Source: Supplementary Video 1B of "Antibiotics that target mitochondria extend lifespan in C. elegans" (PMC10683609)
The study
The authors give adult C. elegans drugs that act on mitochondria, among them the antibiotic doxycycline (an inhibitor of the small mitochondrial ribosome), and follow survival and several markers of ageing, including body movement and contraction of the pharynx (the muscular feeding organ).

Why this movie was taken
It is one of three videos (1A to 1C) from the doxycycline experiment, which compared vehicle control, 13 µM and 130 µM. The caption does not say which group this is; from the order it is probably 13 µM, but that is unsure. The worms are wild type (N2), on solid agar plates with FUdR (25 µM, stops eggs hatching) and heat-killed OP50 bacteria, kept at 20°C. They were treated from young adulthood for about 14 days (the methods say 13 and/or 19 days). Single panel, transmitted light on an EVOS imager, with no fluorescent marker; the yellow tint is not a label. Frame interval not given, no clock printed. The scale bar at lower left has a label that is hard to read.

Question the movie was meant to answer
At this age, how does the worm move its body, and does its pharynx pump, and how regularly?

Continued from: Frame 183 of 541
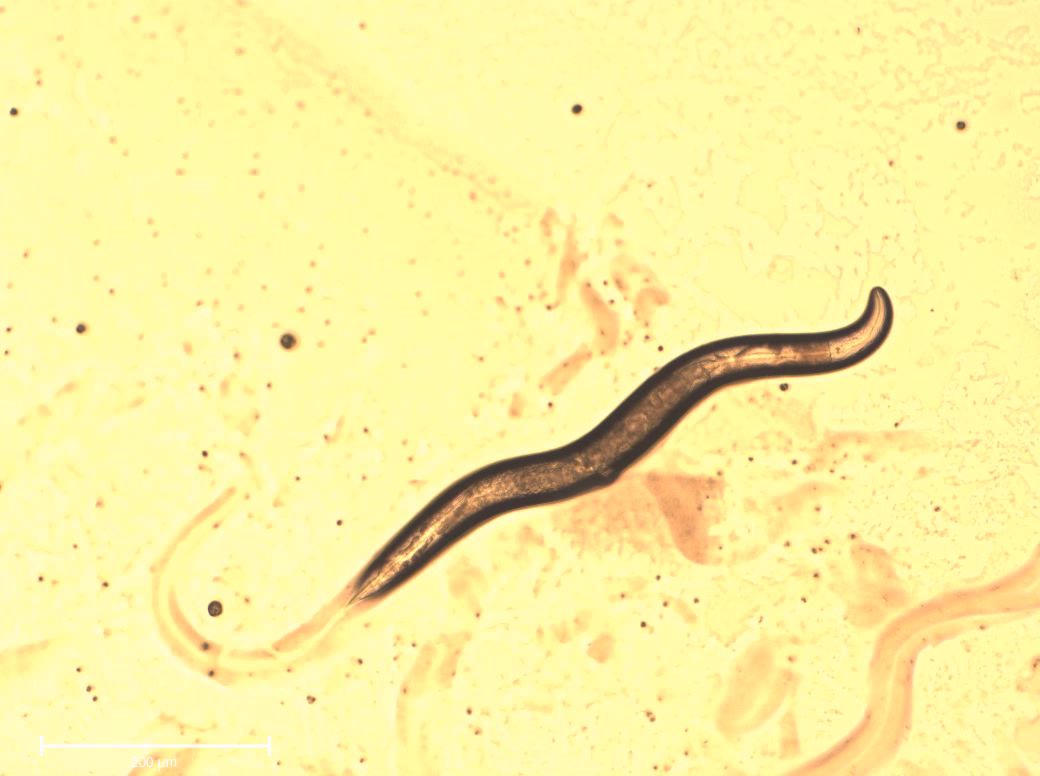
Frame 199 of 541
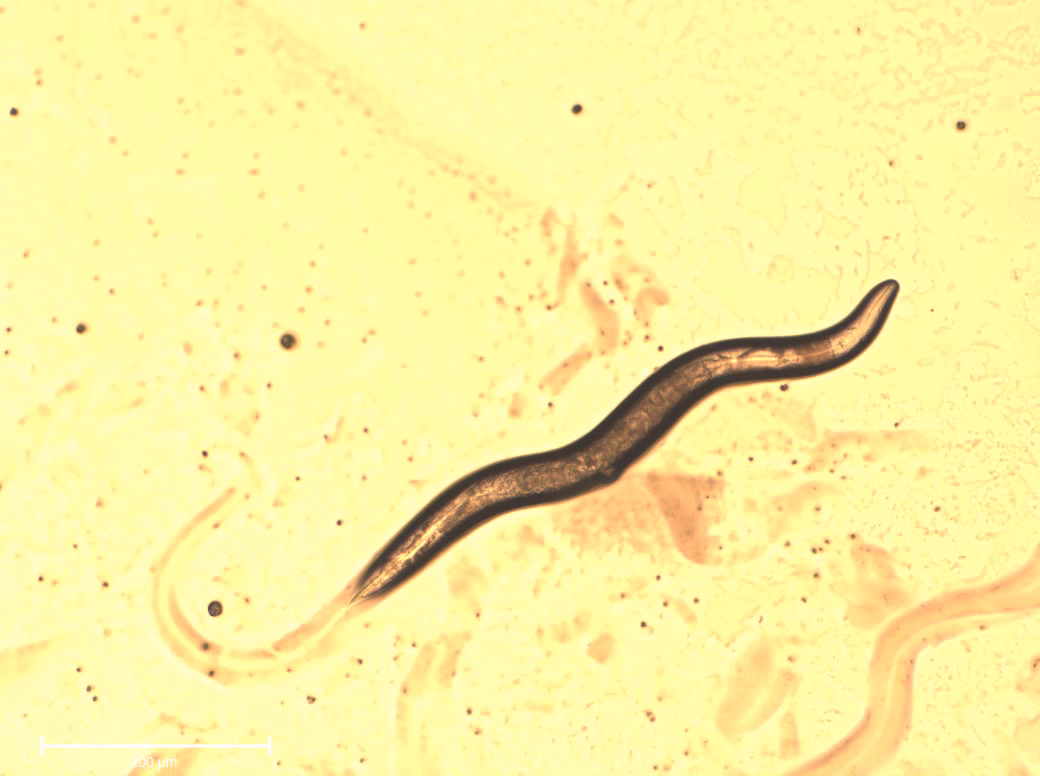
The worm is past the peak of its third dorsal head bend and is letting it out. The nose swings steadily outward toward the ventral side from the start of the interval, so dorsal muscles at the front of the head are probably relaxing as their ventral partners begin to shorten. The turn comes roughly 60 frames after the second dorsal peak, close to the earlier spacing.

The curl does not simply vanish. The front of the head straightens first, while a broad dorsal bend remains around the pharynx–intestine junction and extends into the neck, further back than before. This is a bend passing tailward, and unlike the other dorsal ones it has not faded at the junction. The trunk interior and tail tip advance by another 0.3% of body length or so until about frame 190, then pause.

The probable grinder makes two clear rearward strokes, near frames 187 and 193, then rests slightly further forward. The pharynx therefore keeps pumping while the head unbends and the body creeps.

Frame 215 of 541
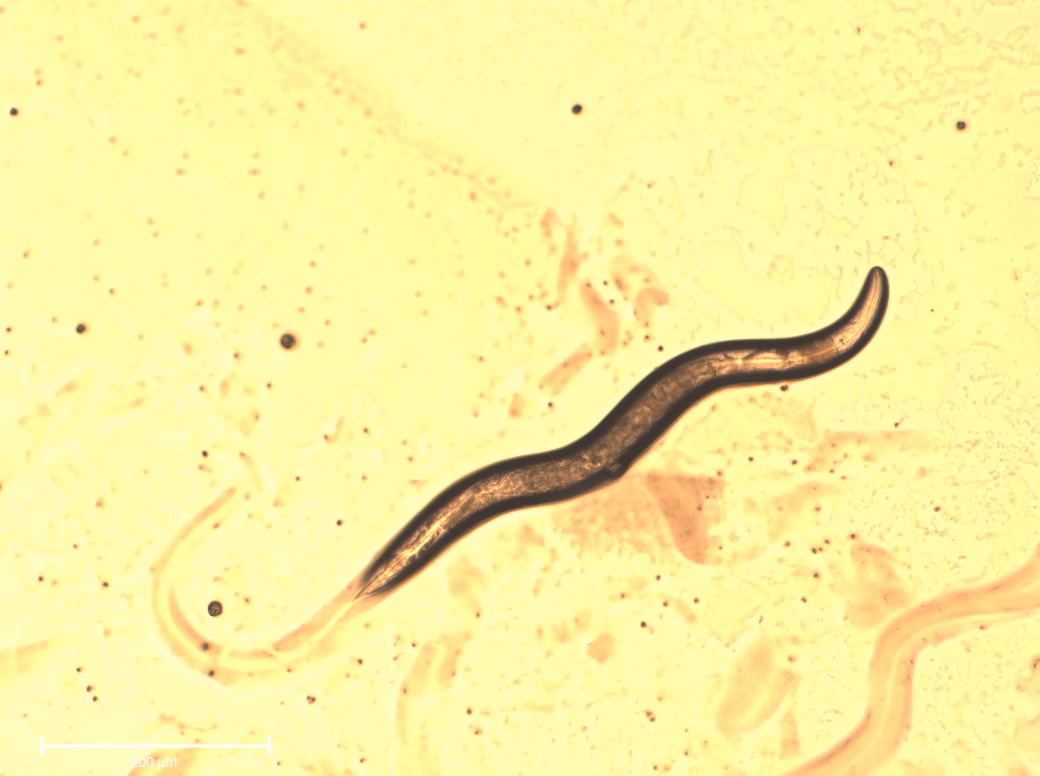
The worm cuts its ventral head swing short and bends dorsally again while creeping forward. The nose keeps drifting outward at first, never reaching straight, turns back near frame 204, and slows as the dorsal curl deepens. Dorsal head muscles are therefore probably re-excited before their ventral partners could take over. This reversal comes much sooner than a cycle of 60–70 frames would predict, so the circuit can restart one side early, perhaps through sensory input or noisy aged signalling.

The older dorsal bend persists across the pharynx–intestine junction and merges at the front with the new curl, while its rear edge moves further into the neck. The neck's own ventral bend shrinks as it arrives. The trunk interior and tail tip slide headward by about 1% of body length, the largest advance in any interval so far, so a bend entering the neck again goes with thrust from body-wall muscle.

The probable grinder makes a clear stroke near frame 211 and a smaller shift near 202, so pumping continues at a modest pace.

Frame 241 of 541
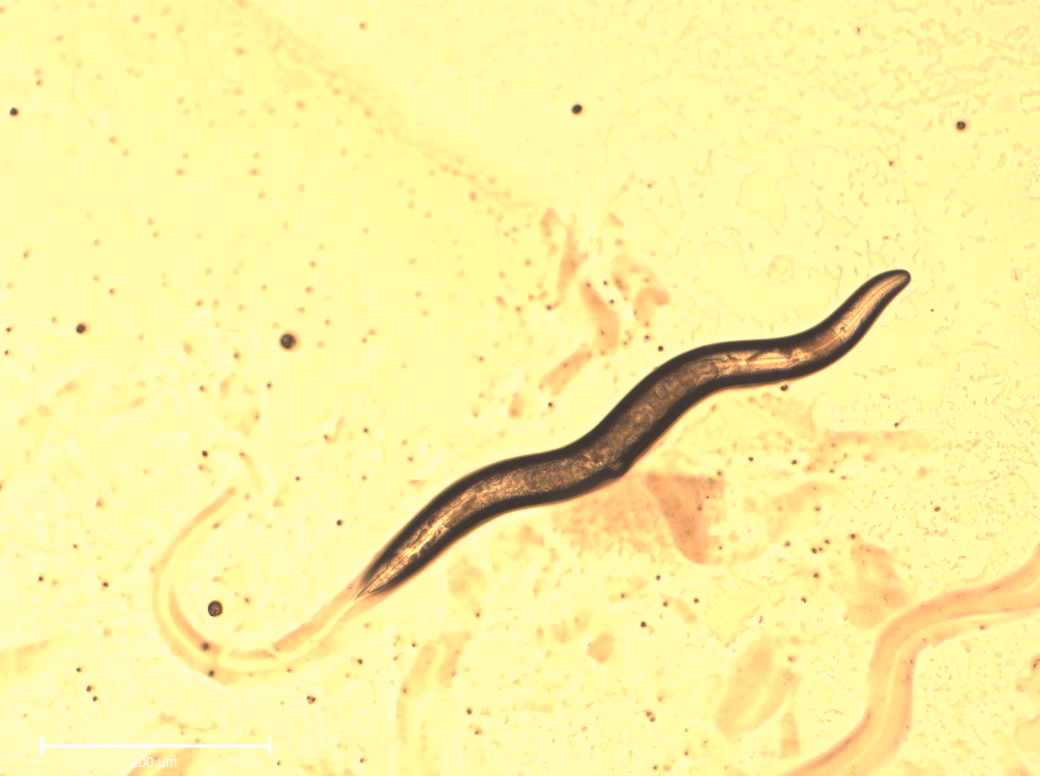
The worm now completes the ventral head swing that it cut short before, and its creep ends. The dorsal curl deepens slightly, peaks near frame 221, then unwinds until the nose passes straight and tips ventrally. Dorsal muscles at the front of the head are therefore probably relaxing as their ventral partners finally take over. This dorsal peak comes about 38 frames after the third, so the early re-excitation looks like an interruption that lengthened the dorsal phase, and alternation itself is intact.

As the nose straightens, the crest of the dorsal bend moves from the head to behind the pharynx–intestine junction, and the neck bends more strongly than before. Because the neck gains bend while the nose loses it, this is a wave passing tailward and not merely a remainder. The trunk and tail tip advance by only about 0.25% of body length more and stop by about frame 229, so the wave does not carry the body further.

The probable grinder makes four strokes, near frames 217, 225, 231 and 239, or one every 6–8 frames.

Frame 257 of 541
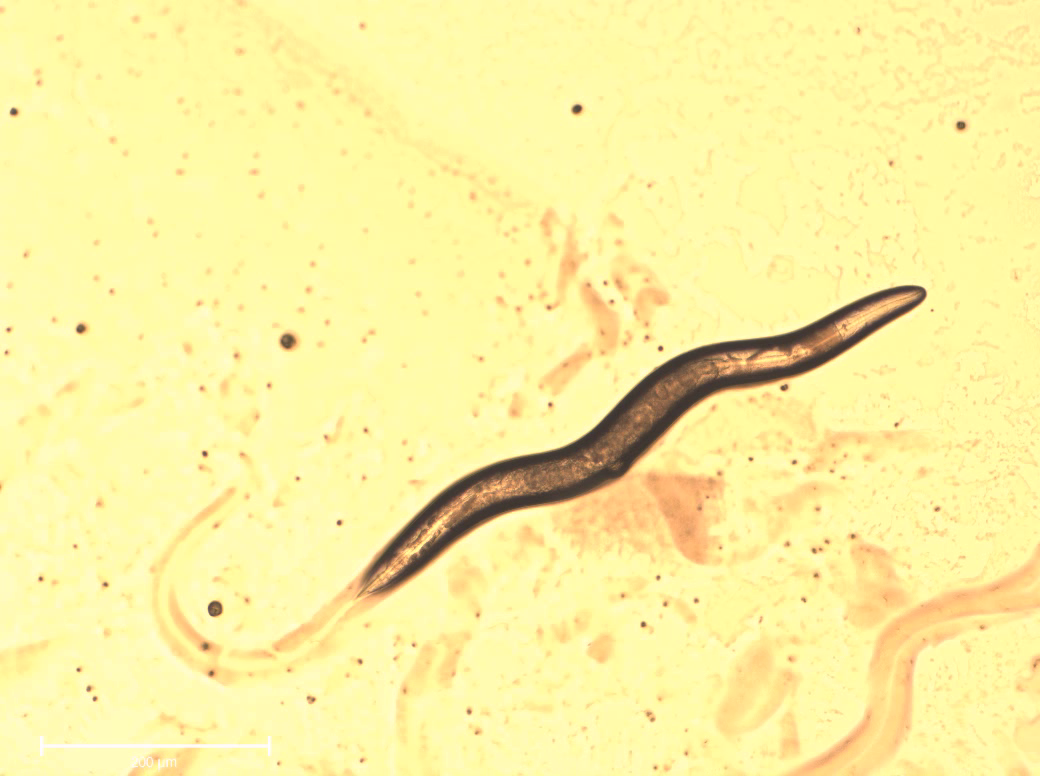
The worm carries its ventral head swing to a peak and then starts to let it out, with the trunk parked again. The nose hooks further ventrally until about frame 250, then unbends by roughly two-thirds. Ventral muscles near the nose are therefore probably beginning to relax as dorsal drive returns. This peak comes roughly 30 frames after the last dorsal one, about the half-cycle expected from the earlier rhythm, so the early re-excitation did not upset the next alternation.

The older dorsal bend now has its crest well behind the pharynx–intestine junction, in the neck, so it has gone on travelling tailward. It is also becoming shallower, and the trunk interior and tail tip do not move, so the wave is dying out before it reaches the trunk.

The probable grinder rests for about twelve frames and then makes two strokes, near frames 251 and 257. Pumping therefore pauses at times but resumes at its usual spacing.

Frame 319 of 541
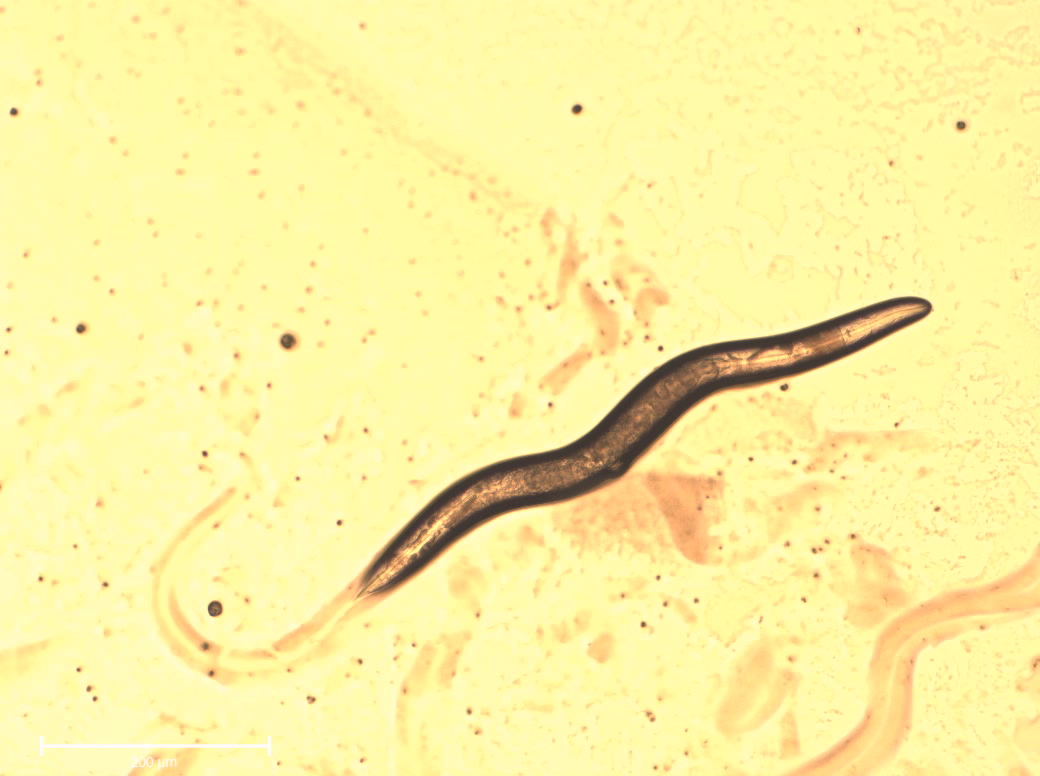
The worm's head circuit completes another full, uninterrupted cycle and the pharynx pumps steadily, while the trunk stays parked. The nose passes from nearly straight into a sharp dorsal curl that peaks near frame 278, then unwinds to a small ventral hook near frame 314 that is beginning to relax. Successive ventral peaks are roughly 60 frames apart, so the rhythm has returned close to its earlier pace, and the premature dorsal re-excitation looks like a passing disturbance, not progressive failure. The dorsal curl is again deeper than the ventral hook, suggesting a bias in motor drive or resting posture.

As the curl unwinds, it briefly broadens toward the pharynx–intestine junction and then fades; the older neck bend flattens too. The trunk and tail tip hold their places, favouring local head searching, although weak coupling to the trunk remains possible.

The probable grinder makes eight rearward strokes, spaced 5–13 frames apart, so the rear bulb contracts several times within one head cycle, independently of which way the nose points.

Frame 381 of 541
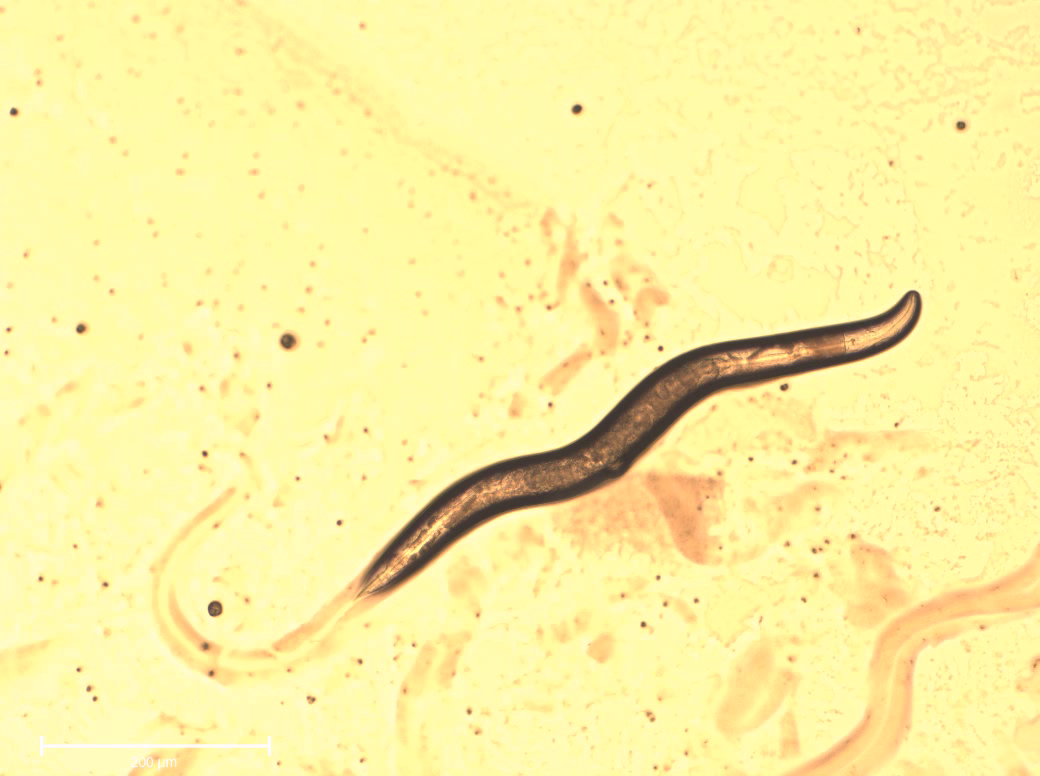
The worm's head circuit interrupts its alternation again, this time on the ventral side. The nose unbends to about straight, hooks ventrally a second time for roughly 20 frames, then swings into a dorsal curl that has just reached its peak, near frame 379. Ventral head muscles are therefore probably re-excited before their dorsal partners can take over. The new curl comes about 100 frames after the last dorsal peak, well beyond the usual 60, so calling the earlier interruption a passing disturbance was too hopeful: such restarts recur and can affect either side. Sensory input, flexible searching or noisy aged signalling could each cause them, yet the final curl shows that the dorsal muscles still bend the nose strongly.

As the curl builds, the pharyngeal region behind it sinks ventrally and the older dorsal neck bend flattens, while the trunk and tail tip hold still, so there is no crawling.

The probable grinder makes six strokes, 6–17 frames apart. Before the last one it rests further forward for about a dozen frames, so pumping is becoming less regular.

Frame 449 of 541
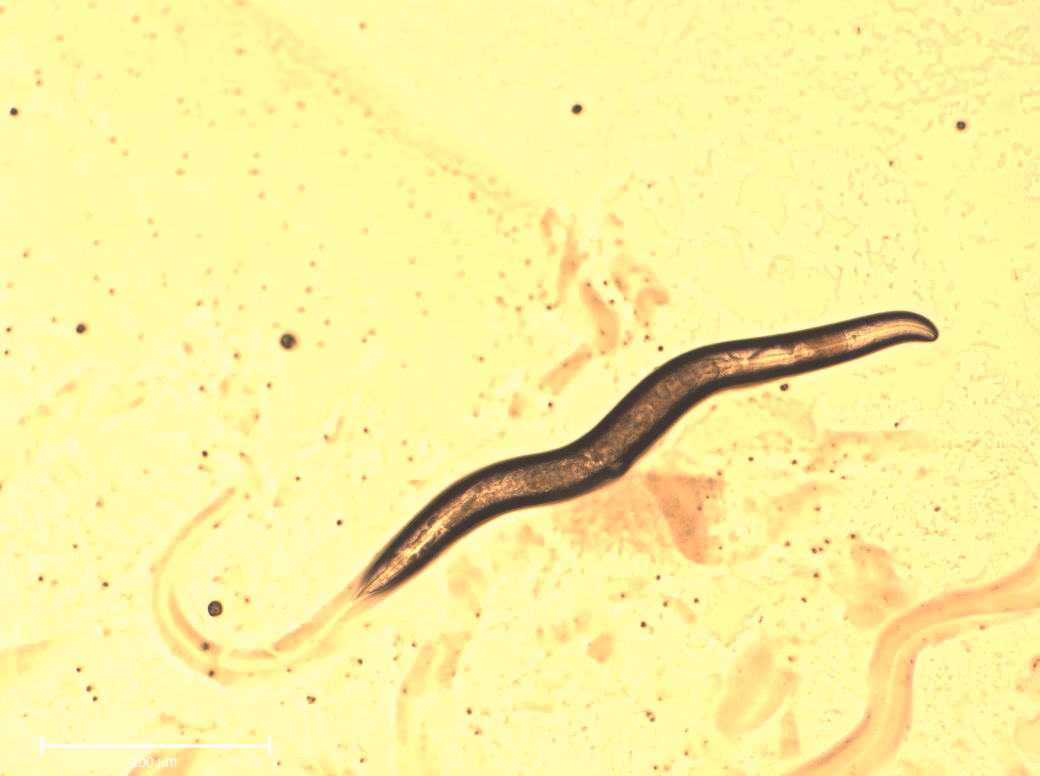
The worm's head circuit skips a ventral turn and repeats the dorsal one before alternation resumes. The dorsal curl, just past its peak at the start, unwinds until the nose is almost straight, but a second, shallower dorsal curl then forms, peaking near frame 417. Only when this relaxes does the nose pass straight and hook ventrally, still deepening at the end. Dorsal muscles near the nose were therefore probably re-excited before ventral partners could take over.

The spacing resembles the earlier dorsal restart, and with the recent ventral one makes the head movement a flexible, irregular alternation and not a steady rhythm. The ventral muscles can still bend the nose, so their failure does not explain the missed turn; sensory input or noisy aged signalling could.

The trunk and tail tip stay put, so no thrust follows. The probable grinder makes only about four clear strokes, near frames 387, 404, 423 and 432, and rests further forward for stretches between them. Pumping has therefore slowed to roughly half its earlier pace, for a reason the movie does not show.

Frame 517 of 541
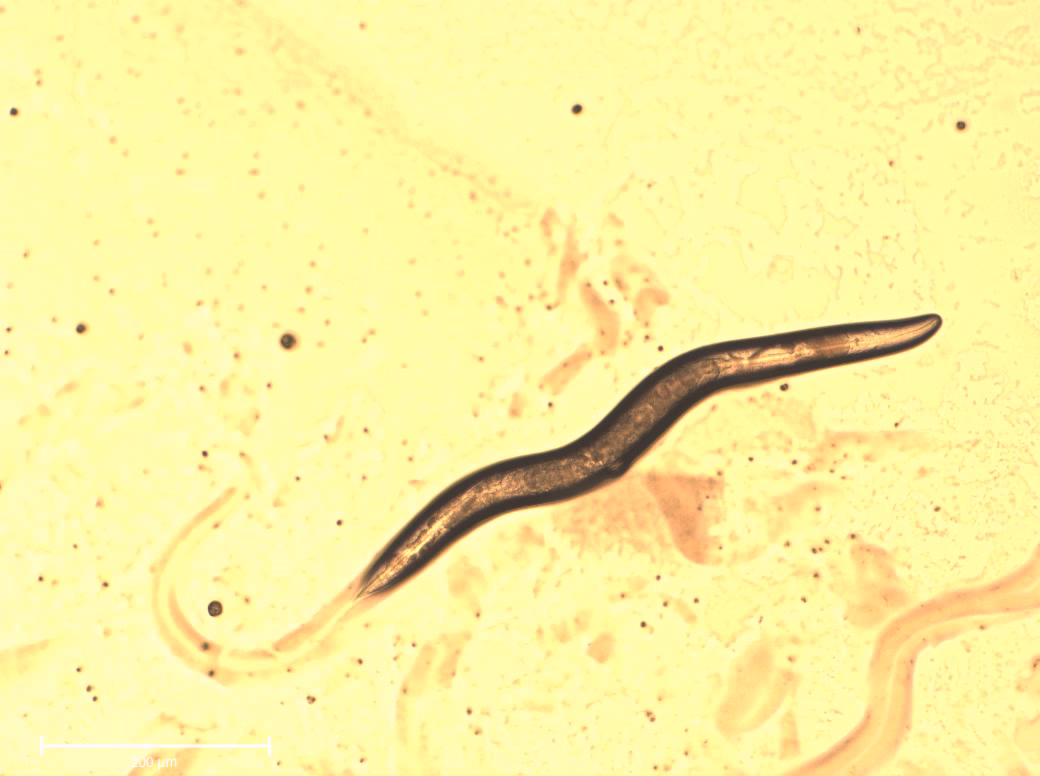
The worm's head circuit takes the nose from its ventral peak back to a dorsal curl, with no restart but a hesitation in between. The ventral hook deepens a little more, peaks near frame 463, then unwinds to near straight. There the nose lingers for roughly fifteen frames before turning up dorsally, and the new curl barely changes at the end. Ventral head muscles are probably relaxing before dorsal drive builds enough to take over, so the two sides briefly balance. This half-cycle takes about 50 frames instead of the usual 25–35, which extends the irregularity from repeated turns to the timing of a single turn. The dorsal curl is much shallower than the strongest earlier ones, but one shallow curl does not show fatigue.

The neck bend, trunk and tail tip hold still, so the swing remains local and gives no thrust.

The probable grinder makes clear strokes near frames 453, 460, 486 and 516. Gaps of 26 and 30 frames separate the later ones, the longest pauses since pumping began, so the pharynx is contracting less often as well as less regularly.

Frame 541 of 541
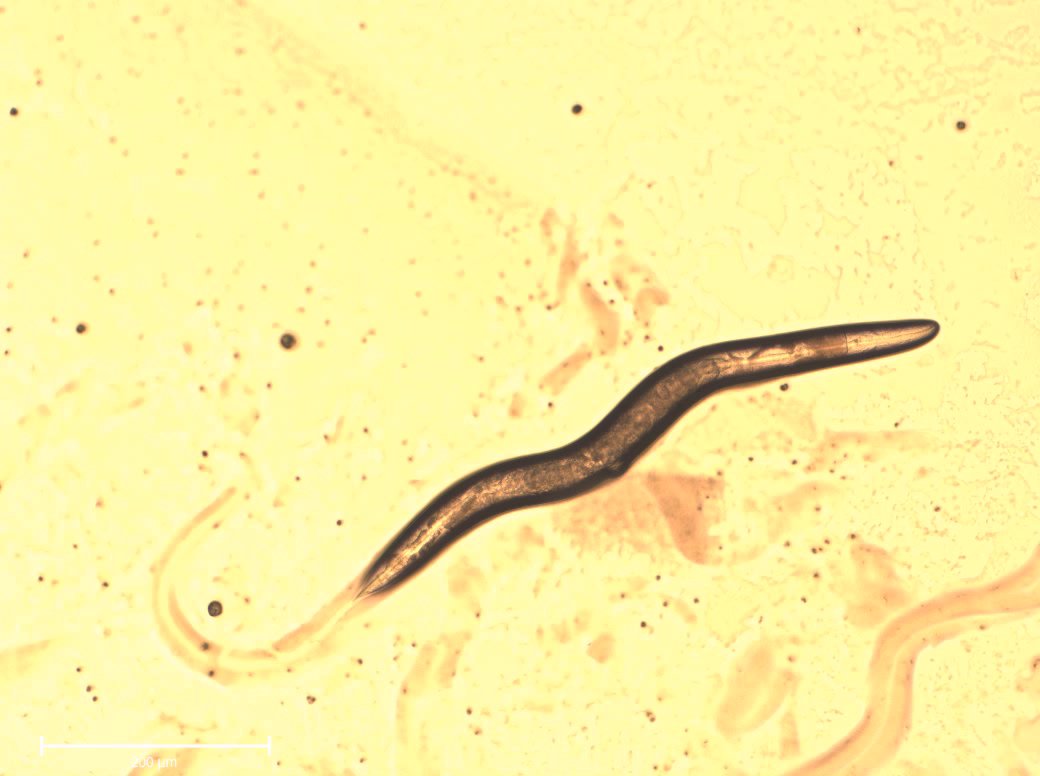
The worm lets out its dorsal head bend, tips slightly ventrally, and turns back almost at once. The nose unbends, fastest at first, passes straight near frame 531 and reaches a very shallow ventral bend near frame 536. It then swings quickly to a slight dorsal bend by the last frame. Dorsal head muscles were therefore probably re-excited soon after their ventral partners took over, which cuts the ventral turn short. The movie ends before this can be followed. The neck bend, trunk and tail tip hold still.

The probable grinder makes two full strokes, near frames 524 and 533, each time lengthening and shifting rearward before returning to a compact spot. It then rests further forward up to the end.

Overall, the head muscles of this aged worm still bend both ways at irregular intervals, the trunk crept only in two short episodes, and the pharynx pumps throughout most of the movie, more slowly and unevenly toward the end. Without a matched control group, none of this can be credited to doxycycline.

